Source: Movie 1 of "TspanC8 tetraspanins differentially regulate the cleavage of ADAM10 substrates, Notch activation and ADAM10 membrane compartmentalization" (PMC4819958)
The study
ADAM10 is a membrane protease that cuts other surface proteins, including Notch. It binds several tetraspanins of the TspanC8 group. The authors express individual TspanC8 in human osteosarcoma U2OS cells carrying human Notch1 (U2OS-N1) and examine ADAM10 function and its behaviour in the plasma membrane.

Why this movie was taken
It is the parental condition, U2OS-N1 cells with no added tetraspanin, for comparison with cells expressing GFP-tagged Tspan5 or Tspan15. Live cells were incubated at 37 °C with Atto647N-labelled Fab fragments of an anti-ADAM10 antibody, at a concentration low enough to detect single molecules. Single greyscale panel, TIRF microscopy (100x/1.45 NA objective); bright spots report labelled ADAM10. One frame every 100 ms, 289 frames, played in real time. No scale bar or clock is visible.

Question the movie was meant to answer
How do individual ADAM10 molecules behave over time in the membrane of these cells?

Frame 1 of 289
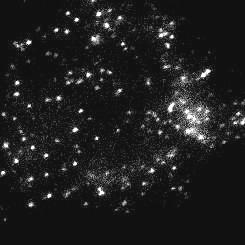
ADAM10 is a single-pass membrane protease whose extracellular catalytic domain cuts neighbouring surface proteins; in Notch, that cut follows ligand binding and permits the later release of the signalling fragment. From other work, TspanC8 tetraspanins help ADAM10 leave the endoplasmic reticulum and accompany it at the surface, where they may influence its partners, its movement and its substrate choice. These parental U2OS-N1 cells rely on the TspanC8 they make themselves, so the movie sets the baseline: does endogenous ADAM10 wander freely, stay confined, or switch between the two?

At this moment ADAM10 is spread over the cell's adherent membrane as dozens of mostly separate spots, with darkness beyond the cell margin. Only a small fraction of the protease carries Fab, so wide spacing reflects sparse labelling rather than scarce ADAM10. Fab is monovalent and should not crosslink its targets. Many spots are probably single molecules, while the brightest and elongated ones could be close neighbours, small clusters or molecules moving during the exposure. Toward one side, spots crowd together over a diffuse haze, perhaps ADAM10-rich or folded membrane, endocytosed Fab just above the surface, or out-of-focus signal. A single frame cannot distinguish mobile from trapped molecules; the following frames must.

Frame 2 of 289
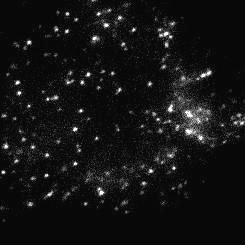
Over 100 ms, ADAM10 in the membrane already looks uneven in its mobility. Many labelled molecules stay put to within a fraction of a spot's width, including isolated ones in the cell's interior, while others, some only a few spot widths away, shift by roughly half a spot's width in differing directions. That scatter argues against whole-cell drift and fits Brownian diffusion within the bilayer. The still molecules may be trapped by tetraspanin assemblies, the cortical cytoskeleton or endocytic structures, but one interval cannot separate trapping from a chance small step.

Near the top of the cell, a bright spot stands where only faint signal was; a Fab probably just bound there, or a fast molecule slowed enough to form a sharp image. The elongated signal at the cell margin now resolves into a short row of spots, favouring close neighbours, perhaps along a thin protrusion. The crowded hazy region persists, so it is not momentary noise.

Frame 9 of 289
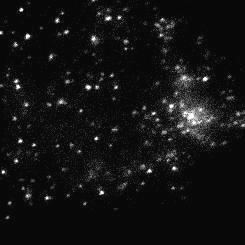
Over 0.7 s, labelled ADAM10 separates more clearly into slow and mobile behaviour. Several molecules in the cell's interior and near its lower edge keep their places to within about a spot's width through the whole interval, making chance small steps an unlikely explanation for all of them. These molecules are probably confined or tethered, but the movie cannot say by what. Many of their neighbours have shifted or been replaced, so confinement is local.

At the margin, the compact row loosens into separate spots, then loses its outer member while an inner one persists. This fits molecules moving independently rather than one stable cluster. One bright, almost stationary interior spot vanishes abruptly, while an isolated one near the crowded region fades in place. Bleaching, Fab release or departure from the evanescent field could explain either; neither loss demonstrates endocytosis. The crowded haze looks stronger now, but it has fluctuated, so it is not evidence of ADAM10 accumulating.

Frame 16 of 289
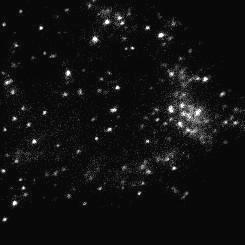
Over these 0.7 s, some ADAM10 molecules keep their confinement, now for roughly 1.5 s in the longest-lasting cases. Molecules in the cell's interior and near its lower edge hold their places, as does the bright one just outside the crowded region. Near the top, a close pair stays put while a brighter neighbour shifts by about a spot's width over two frames and then leaves or fades. The obstacle or tether therefore acts very locally, which would fit small tetraspanin assemblies or cytoskeletal compartments, although neither is visible.

Toward the upper margin, a loose group of spots thins as one bright spot strengthens and remains in place. A mobile ADAM10 may have been captured beside a confined one, but new Fab binding or a change in height within the evanescent field could also brighten it.

The crowded membrane keeps exchanging bright positions while its overall extent persists, and its central glow drops back, again giving no sign of accumulation.

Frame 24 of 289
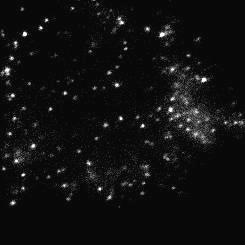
Labelled ADAM10 continues to mix prolonged local confinement with turnover. Over this 0.8 s, a molecule in the cell's interior stays within about a spot's width, as does the bright one beside the crowded membrane, extending its apparent residence beyond 2 s. Another interior molecule creeps roughly a spot's width in small steps, so slow motion is not always strict immobility.

The close pair near the top was not a lasting unit: one member dims and disappears while its partner stays, and a third molecule appears beside it and lingers. This may reflect a small trapping site shared by exchanging molecules, but chance proximity and new Fab binding remain possible. Two bright signals also dissipate: one dims progressively almost in place, the other broadens and then disappears. They probably contained several labelled molecules that separated, bleached or left the evanescent field; dissociation of a tetraspanin assembly cannot be shown.

The crowded membrane keeps its overall extent while its bright positions exchange.

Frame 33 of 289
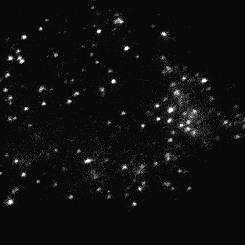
Individual ADAM10 molecules can pass between near-immobility and small displacements, so confinement looks leaky. An interior molecule that had held its place then shifts by about a spot's width within a few frames and settles again. This fits a hop between neighbouring tethers or compartments, though a random walk could produce it. Another molecule wanders visibly, while the one beside the crowded membrane remains fixed, extending its apparent residence to about 3 s.

An isolated molecule between the interior and the crowded zone dims for about 0.2 s, then brightens at the same position. Fluorophore blinking or a small height change is probable, so dimming does not always mean departure.

The close pair near the top draws together and ends as one bright spot. The two molecules may now be too close to resolve, but this does not prove binding. Farther along, a bright, elongated signal leaves one compact spot, suggesting labelled neighbours left or bleached. The crowded haze weakens, leaving persistent spots clearer, probably another fluctuation.

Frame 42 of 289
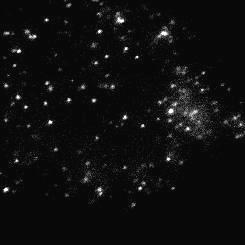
ADAM10 confinement ends in a clear hop. The bright molecule on the outer side of the crowded membrane, fixed for about 3.5 s, disappears from its place as a spot of similar brightness appears about a spot's width away within 0.1 s; that spot stays fixed for roughly 0.6 s while it dims. Escape from one tether or compartment into another is the simplest reading, though a loss coinciding with an arrival is possible. On the inner side of the same region, by contrast, some molecules have kept their places since the first frame, now about 4 s.

Some molecules keep close company while still moving. In the interior, one signal resolves into two spots, blurs together, separates along a different direction, merges and separates again, all within a few spot widths over 0.9 s. A common tetraspanin assembly or cytoskeletal corral could do this, but so could repeated chance passes. Elsewhere, a bright spot opens into a loose group of three, while a neighbouring trio reduces to a close pair.

At the upper margin, one spot brightens and broadens into a branched patch. Labelled molecules may be gathering there, or the membrane edge may be settling closer to the glass.

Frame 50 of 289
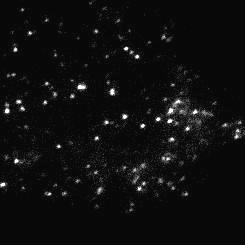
Labelled ADAM10 molecules can keep company for several frames even as their shared position shifts. In the interior, a streak beside a spot draws into one bright, often two-lobed signal, which then creeps about a spot's width over roughly 0.5 s. Joint travel would fit a small mobile assembly, perhaps built around endogenous TspanC8, better than a fixed trap, but overlapping independent paths remain possible. Another interior spot gains a close neighbour; the two separate slightly, then blend into one brighter signal.

Confinement also persists: several interior molecules hold still, and those on the inner side of the crowded membrane reach about 5 s. Two stationary molecules farther up dim and rebrighten in place, again probably blinking or changing height, and a third appears between them.

The branched patch at the upper margin stays bright for about 0.5 s, then resolves into separate spots and mostly vanishes. Stable gathering or lasting membrane settling there now looks unlikely; a brief crowding or membrane contact fits better.

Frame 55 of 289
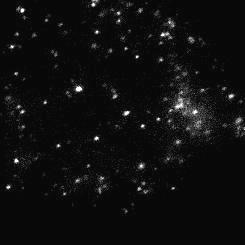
Labelled ADAM10 molecules repeatedly separate and rejoin over short distances, which weakens the earlier suggestion that the two-lobed interior signal was a small assembly travelling as a unit. Its lobes split within 0.1 s, form a row of three with a neighbour for about 0.3 s, then two members draw back into one bright spot as the third dims. A second interior spot likewise resolves into two, then blends again about a spot's width away. Loose sharing of a small membrane area is plausible, perhaps through weak tetraspanin contacts or a cytoskeletal corral, but chance crossings remain possible.

Several interior molecules keep their places, including those on the inner side of the crowded membrane, now for over 5 s. In the row of three farther up, only the middle molecule vanishes, so its flankers were held independently. Across the cell, however, visible spots have fallen by roughly a third since the first second, so bleaching, Fab loss or departure is outpacing new labelling.

Near the lower margin, a loose streaky group gives way to one bright, fairly stationary spot, probably through convergence or capture. Spots become more numerous along the upper margin while the lower one thins, perhaps reflecting shifting membrane contact; the crowded haze also brightens again.

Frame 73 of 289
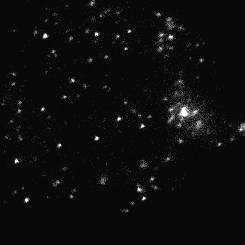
ADAM10 shows both ends of its mobility range over this 1.8 s. Several interior molecules, and one near the cell's left edge, remain within a fraction of a spot's width, while another holds still for at least 1.2 s and then shifts by roughly a spot's width within 0.3 s. That sequence supports leaky confinement, probably escape from a weak tether or cytoskeletal compartment. Confinement also ends: a molecule immediately inside the crowded membrane, in place since the first frame, disappears from its site after about 7 s, having bleached, moved or lost its Fab.

Close company is again temporary. The brightest interior signal elongates, then gives way to dimmer, scattered spots, and the nearby two-lobed signal splits, briefly regroups and disperses. Loose shared areas fit better than stable complexes.

Within the crowded membrane, a row of spots gives way to one intense focus that lasts at least 0.6 s. The surrounding haze dips early and then recovers, and the upper margin brightens with it. Labelled ADAM10 may be converging locally, perhaps at an endocytic site, but a shared change in membrane height or illumination could also brighten both places.

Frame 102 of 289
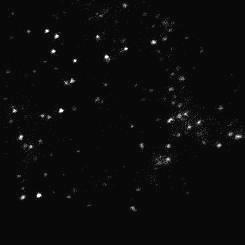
ADAM10's local crowding proves transient, while some individual confinement outlasts it. The intense focus in the crowded membrane remains recognisable for about 1 s, then opens into a few bright spots and finally a looser scatter as the haze weakens. That dispersal makes an endocytic site less likely, though not excluded; mobile neighbours converging and separating, or a fold briefly nearing the glass, fits better. Near the upper right margin, another group likewise becomes a bright patch and breaks up within about 1 s.

Meanwhile, several upper-interior sites stay occupied to within about a spot's width for the full 2.9 s. One dims and recovers in place, and two gain close neighbours without shifting. Stable tethering is probable, although unseen exchange at a shared site is possible. A site nearer the crowded zone, held to within a fraction of a spot's width since the first frame, empties after almost 10 s; a dimmer spot a few widths away could be the escaped molecule or another one. Visible spots across the cell also fall by about a fifth, probably through bleaching, Fab loss or dispersal.

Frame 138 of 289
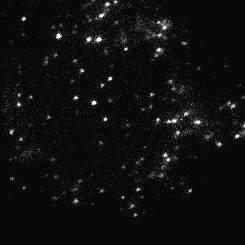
ADAM10 confinement proves durable at some sites and leaky at others. In the upper interior, one site stays occupied for the full 3.6 s, dimming early and recovering in place. On the inner edge of the crowded membrane, the site that emptied at about 7 s, and since then showed only brief dim signal, fills again within 0.2 s at the same place and stays fixed for the remaining 3.5 s. A trap that captures successive molecules would explain this, as would one molecule that was dark for about 3 s. By contrast, a bright interior neighbour holds for at least 1.8 s, then vanishes.

A close interior pair separates over about 1.2 s: one member moves rather more than a spot's width away and then holds at its new place, while the other stays almost still. They therefore need not share a rigid complex, and the mover appears to be captured anew.

By the end, spots and diffuse background brighten across most of the cell within 0.6 s, and visible spots nearly double, while the long-held sites brighten in place. So broad and sudden a rise probably reflects illumination or membrane height, not ADAM10 recruitment; unchanged spot widths make a focus shift less likely.

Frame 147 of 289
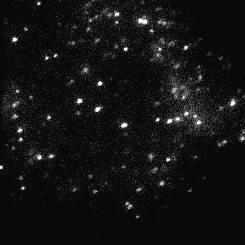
ADAM10 again spans a range from near-immobility to fast displacement among close neighbours. The long-held upper-interior site and the one on the inner edge of the crowded membrane stay occupied in place throughout these 0.9 s. Two bright mid-interior molecules instead creep about a spot's width in a similar direction. Because nearby sites stay fixed, this is not whole-cell drift; it could reflect slow local movement of a tether or simply chance.

One interior molecule vanishes as a bright spot appears several spot widths away within 0.1 s, where faint signal already lay, and remains there for about 0.8 s. A fast step followed by capture is possible, but so are loss of one molecule and new labelling of another.

A close interior pair dims over about 0.5 s; one member then recovers while the other disappears, consistent with independent behaviour. Toward the upper margin, another bright pair separates and is lost within about 0.5 s, and a nearby focus disperses as well, so close company again proves temporary.

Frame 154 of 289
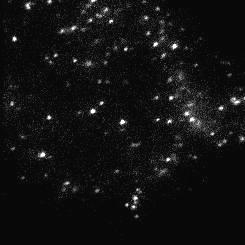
Confined ADAM10 sites again outlast the company their molecules keep. The long-held upper-interior site has been occupied in nearly every frame since the movie began, an apparent residence past 15 s, and the one on the inner edge of the crowded membrane also holds while its immediate neighbour disappears. By contrast, an elongated mid-interior signal resolves into two within about 0.2 s, and its members end some two spot widths apart, favouring independent molecules or weak contact over a rigid complex. The bright molecule beside them holds its place for about 0.5 s, then is lost within 0.2 s, probably through bleaching, Fab loss or a fast step.

Just above, another molecule dims, recovers at the same site, then fades again, which fits blinking or height changes better than repeated escape.

At the lower margin, a close pair compacts into a bright patch for about 0.2–0.3 s, then opens into a loose row of spots. Mobile ADAM10 may be converging and scattering along a narrow edge, although new arrivals or brief membrane contact with the glass could contribute. The whole cell brightens a little further at the start and then slips back, again more likely illumination or membrane height than recruitment.

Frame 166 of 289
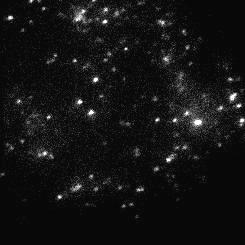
ADAM10 confinement leaks one molecule at a time. On the inner side of the crowded membrane, one molecule holds for about 1 s, then shifts roughly a spot's width within the last 0.2 s, while its neighbour a few widths away stays fixed. That fits escape from a local tether or compartment rather than membrane drift. The long-held upper-interior site stays occupied, now beyond 16 s.

Within the crowded membrane, two spots merge, separate, then draw together again over about 0.8 s into one intense focus beside a stationary third. Labelled molecules may be sharing a small area, but binding or endocytosis cannot be inferred.

Mid-cell, a bright molecule vanishes within 0.2 s and dim signal returns there about 0.4 s later, probably through blinking or a new occupant. A faint site brightens and then creeps slightly, while a companion below it disappears as another spot appears several widths away, either a fast step or an unrelated arrival.

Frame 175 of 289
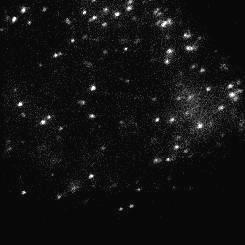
ADAM10 shows strict confinement, slow drift and a loose hold side by side. Over these 0.9 s the long-held upper-interior site does not measurably move, taking its occupancy past 17 s, and the molecule just outside the crowded membrane also stays fixed. On that region's inner side, the molecule that had just left its place travels on to nearly one and a half spot widths away, then comes back to within about half a spot's width of its old position by 0.7 s. A flexible tether or a small compartment fits that return better than a clean escape, though replacement by a neighbour is possible.

Between the upper interior and mid-cell, a bright molecule creeps about one and a half spot widths in small, mostly same-direction steps, and a bright one below it edges the same way by less. With fixed sites nearby, whole-cell drift is excluded; a slowly moving tether or slow diffusion is possible.

The intense focus in the crowded membrane becomes two-lobed within 0.1 s, then leaves one compact spot that shifts only late, while the third spot beside it fades. At the upper margin, another bright patch loosens equally fast. Close to the upper right edge, a pair separates, blends into one and separates again, fitting loose sharing of a small area or chance crossings rather than stable binding.

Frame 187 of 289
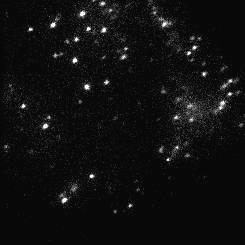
Labelled ADAM10 again combines tight local holding with slow wandering. A molecule near the lower margin and several upper-interior sites keep their positions for the full 1.2 s. In contrast, a bright molecule between the upper interior and mid-cell edges one way, then turns and creeps back past its starting point by about a spot's width. That reversal suits slow diffusion or a loose compartment better than directed transport.

Two bright spots appear in the upper interior and stay nearly fixed, one for 0.8 s, the other for 0.6 s. Fab may have bound ADAM10 that was already confined, or mobile molecules may have been captured.

Near the upper right edge, the pair that had blended and separated stays together while its axis turns, then holds a fairly steady diagonal spacing. Sharing a small area is now somewhat more plausible than chance crossing, though binding is not shown. The compact remnant of the crowded membrane's intense focus vanishes within 0.2 s, so that gathering has left no lasting site.

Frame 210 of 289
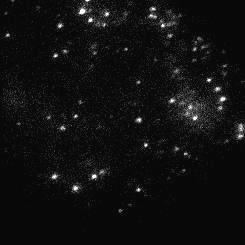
ADAM10 shows a release from confinement and, probably, the reverse. On the outer side of the crowded membrane, two close molecules hold their spacing for about 1.9 s; then one shifts by nearly a spot's width within 0.4 s while its neighbour stays, fitting escape from a local tether. In mid-cell, a blurred, displaced signal sharpens into a compact spot. A fast molecule may have slowed there, but the link is uncertain.

Several dim upper- and left-interior sites stay fixed for the full 2.3 s, while a bright molecule among them creeps about two spot widths one way over 1.5 s. The bright molecule that earlier reversed course now stays nearly still for about 1.9 s, then vanishes, so one ADAM10 may change its mobility before bleaching or leaving.

Toward the upper right edge, a diagonal pair loses its spacing, draws together and leaves one fading spot, weakening the case for a stable partnership. Two molecules in the crowded membrane also converge until only one is resolved; binding is not shown.

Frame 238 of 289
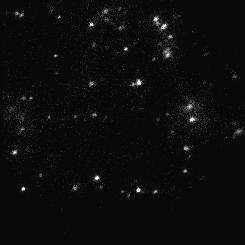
ADAM10 confinement shows both its grip and its limit over these 2.8 s. Within the crowded membrane, one molecule stays essentially fixed while its neighbour wanders by up to about a spot's width and partly returns, favouring a small compartment or flexible tether over rigid anchoring. On that region's inner edge, a molecule holds for about 1.9 s, then its site empties as a bright spot appears two to three spot widths away within 0.4 s. A rapid escape is plausible, but so is a separate arrival. Several upper-interior sites and one at the lower margin remain occupied in place throughout.

At the upper right margin, a whole group of spots loses about four-fifths of its signal within 0.1 s, then returns within 0.3 s with some spots in their former places; the same happens again about 0.5 s later. The crowded haze dims more mildly in step at the first drop, while held interior molecules do not. Individual molecules cannot bleach or unbind and recover together, so the marginal membrane probably moves out of and back into the evanescent field, or its illumination flickers.

On the outer side of the crowded membrane, the row of molecules scatters within 1 s. At the upper margin, a bright molecule fixed for at least 2.3 s disappears within 0.5 s, through bleaching, Fab loss or departure.

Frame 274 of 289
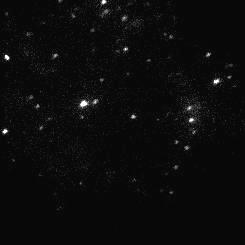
ADAM10 keeps its range from tight holding to slow travel, and even the long-held sites eventually empty. Over these 3.6 s, two upper-interior sites stay occupied in place, as does a pair in the crowded membrane, one member dimming and then recovering. A bright mid-interior molecule stays within about a spot's width for at least 3 s, then vanishes within 0.6 s. To one side of it, another moves about three spot widths, mostly one way, brightening and gaining a companion that later stands about two spot widths away. Slow diffusion or a drifting tether would fit, and fixed neighbours exclude whole-cell drift.

Three bright molecules at or near the lower margin disappear at different times, the last after creeping slightly. Staggered loss suggests independent bleaching, Fab loss or departure rather than a single membrane lift. Meanwhile, spots appear at the left edge and one stays for at least 1.2 s, so labelling or capture continues. The row toward the upper right loosens and dims, again without lasting company.

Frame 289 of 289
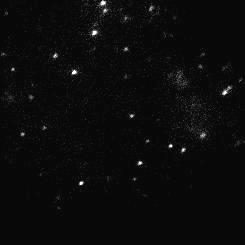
Endogenous ADAM10 ends the movie as heterogeneous as it began. Several upper- and mid-interior sites keep their places throughout these 1.5 s, among them the one occupied in nearly every frame since the start, almost 29 s. A bright molecule between them appears and then stays fixed for about 0.8 s, probably newly captured or newly labelled. Meanwhile one at the left edge creeps some two spot widths, mostly one way, then slows, fitting slow diffusion that meets local hindrance.

The bright mid-interior molecule and its companion stand farther apart over 0.7 s, then only one spot remains, then none. The long-held pair in the crowded membrane also empties one member at a time while haze persists, so those sites were not permanent. Toward the right edge, two molecules move partly in the same direction, but the gap between them narrows from nearly two spot widths to about one before it steadies for roughly 0.5 s. That is convergence rather than travel as a unit; brief sharing of a small area or a chance encounter fits.

The baseline is thus a mix of confinement, slow wandering and occasional switching. Sparse labelling, bleaching and unseen exchange leave its molecular cause, including any role for endogenous TspanC8, unresolved here.

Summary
ADAM10 cuts neighbouring surface proteins such as Notch, so its mobility influences which partners it meets. Sparse Fab labelling shows endogenous ADAM10 as mostly separate spots on the adherent membrane. Some molecules hold to within a fraction of a spot's width while close neighbours shift or disappear, so movement is governed locally and not by whole-cell drift. An upper-interior site is occupied in nearly every frame for all 28.8 s. Two sites on the inner side of the crowded membrane hold from the start for about 7 and 10 s; the first then refills in place about 3 s later. Confinement leaked: molecules held, then shifted by about a spot's width, near 3, 3.5, 7, 16.5 and 21 s, and the one at 16.5 s came back within about 0.7 s. Others crept one to three spot widths over seconds. Close pairs usually separated or lost a member, and bright patches at the margin and in the crowded membrane broke up within about a second. Visible spots fell from about 150 to 60 by 13 s, nearly doubled within about 1.5 s as the whole cell brightened, then fell to about 40. The fall probably reflects bleaching, Fab loss and departure; the jump probably reflects illumination or membrane height.

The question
The movie answers partly. Individual ADAM10 molecules are heterogeneous: some are confined for seconds, some wander slowly, and some appear to switch. Confinement is supported by frames 2–55 and 102–175, slow wandering by 166–187 and 238–289, and apparent release by 24–42, 55–73, 154–166 and 187–210, with a return in 166–175. Automatic linking of spots supports the long holds, but diffusion coefficients and the fraction in each state are not established, because fast molecules blur or lose their identity within 100 ms and the slow ones are favoured. Bleaching, blinking and unseen exchange limit residence times. What holds ADAM10, and any TspanC8 effect, requires calibrated tracking and comparison with the Tspan5 and Tspan15 cells.

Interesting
1. An upper-interior site is occupied in all but two frames from 1 to 289, with no measurable wandering for most of that time. This could be a durable anchor, or a trap visited by successive molecules. The occupancy is certain; its cause is not, and Fab stuck to the glass is possible, although cell-free glass is nearly spotless. Test with ADAM10-knockout cells, two-colour Fab, and markers for adhesions, clathrin and tetraspanins.

2. A site on the inner edge of the crowded membrane is held in frames 1–70, nearly empty until 102, then held again at the same place. It may be a trap that captures ADAM10 repeatedly, or one molecule that went dark for about 3 s. Confidence in the recurrence is high, in capture moderate; test with two-colour Fab and a fluorophore that blinks less.

3. A group of spots at the upper right margin nearly vanishes together within 0.1 s and returns within 0.3 s (frames 227–230), and that margin and the crowded haze tend to brighten and dim together. Marginal membrane moving in and out of the evanescent field, or uneven illumination, could explain this and some of the transient bright patches. Confidence that it is not ADAM10 turnover is high; test with a membrane dye and varied TIRF depth.

